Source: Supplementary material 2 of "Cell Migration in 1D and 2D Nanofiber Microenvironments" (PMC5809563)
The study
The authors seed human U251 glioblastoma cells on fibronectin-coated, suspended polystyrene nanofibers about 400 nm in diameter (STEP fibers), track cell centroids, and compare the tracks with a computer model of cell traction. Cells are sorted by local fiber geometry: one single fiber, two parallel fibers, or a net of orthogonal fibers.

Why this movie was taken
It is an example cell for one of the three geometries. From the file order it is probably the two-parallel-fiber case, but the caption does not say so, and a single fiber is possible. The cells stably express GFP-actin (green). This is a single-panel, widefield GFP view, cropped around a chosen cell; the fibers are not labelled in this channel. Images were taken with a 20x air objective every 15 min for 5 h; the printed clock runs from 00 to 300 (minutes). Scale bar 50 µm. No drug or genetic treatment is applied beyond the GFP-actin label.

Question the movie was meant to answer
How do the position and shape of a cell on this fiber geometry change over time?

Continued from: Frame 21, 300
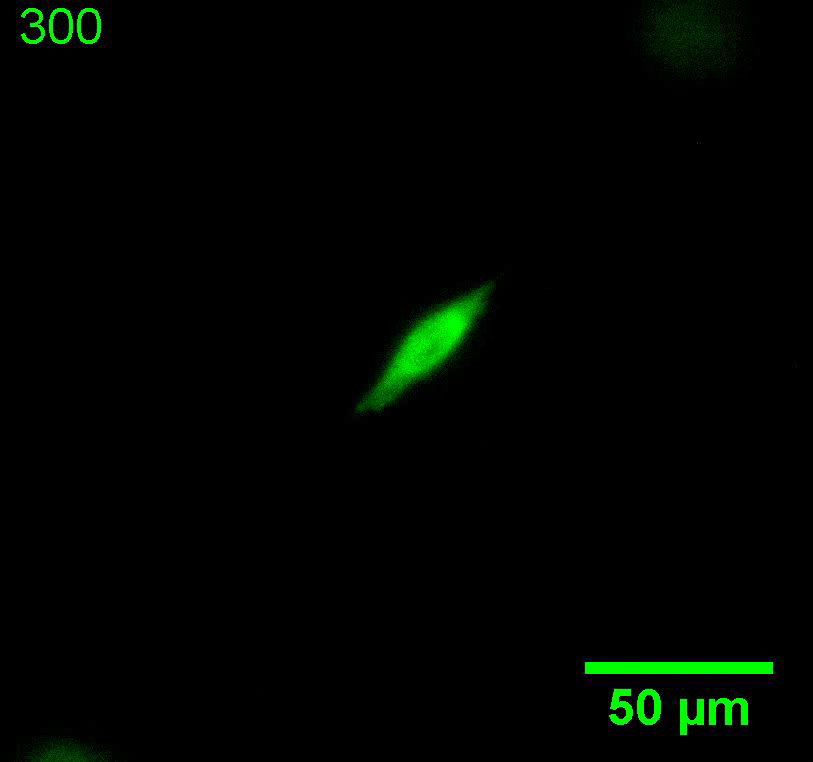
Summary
This U251 cell moves along essentially one axis by stretching and letting go. Its front extends, probably by actin polymerization, while its rear grips. Tension, probably from myosin II, builds until the rear releases and the body recoils forward; adhesions and myosin are not labelled. Unmodified U251 cells are known to migrate by such stick-slip on suspended fibers (PMC9982589). From 0 to 45 min the cell, about 60 µm long, pulls in its rear. It then protrudes steadily and recoils sharply at 90, to about 39 µm. The rear re-extends backward, lengthening the cell to about 61 µm at 105, before releasing again by 135. Another stretch to 180 ends in recoil at 195, followed by a rare balanced glide at 225. At 240 the rear grips again. The cell stretches to about 66 µm, counting its faint threads, then its old front lets go and by 285 it has reversed, with the former tail leading. By 240 it had travelled roughly 140 µm; at 300 it ends about 105 µm from its start, still extending in the new direction.

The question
The movie answers this partly. Position and shape change together. The cell stays spindle-like on one axis, its length cycling between about 37 µm when recoiled and 60 to 66 µm when stretched. Its middle moves least during stretching and fastest on the forward run during rear release (90, 135, 195), although the glide from 210 to 225 shows that large recoil is not required. Direction persists for about four hours, then reverses (compare 225 with 300). Two parallel fibers are the better reading: paired strands are resolved at 0, 75, 90, 135, 240 and 285, about 2.5 to 4 µm apart, and single tips tend to fall near one or other of the same two lines. This remains unproven, because the fibers are unseen and another spindle-shaped cell from the same study also briefly splits one end. One cell sampled every 15 min cannot show what is specific to this geometry.

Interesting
First, GFP-actin stays brightest on the old front side of the nucleus after reversal, so body polarity and travel direction can separate. This could reflect lagging internal organization or simply thicker cytoplasm; overall brightness closely follows cell shortening, and the display saturates in the shortest frames. The pattern is clear; its meaning is uncertain. Imaging Lifeact with a volume dye and a centrosome marker would test this.

Second, the rear can extend again (90 to 105) and later become the front, suggesting that both ends stay competent and compete through adhesion strength. I am fairly confident of the reversal, less so of the mechanism. Paxillin imaging, laser release of one end and low-dose blebbistatin would test it, with faster frames.

Third, the actin-rich body advances more than either end from 225 to 240, leaving a thin tail, so the cell may haul its nucleus forward before releasing its rear. Confidence is moderate, because the nucleus is only inferred. In other U251 cells on suspended fibers nucleus and cell body move together (PMC9982589). A nuclear label and disruption of the LINC complex, which couples nucleus to cytoskeleton, would test this.

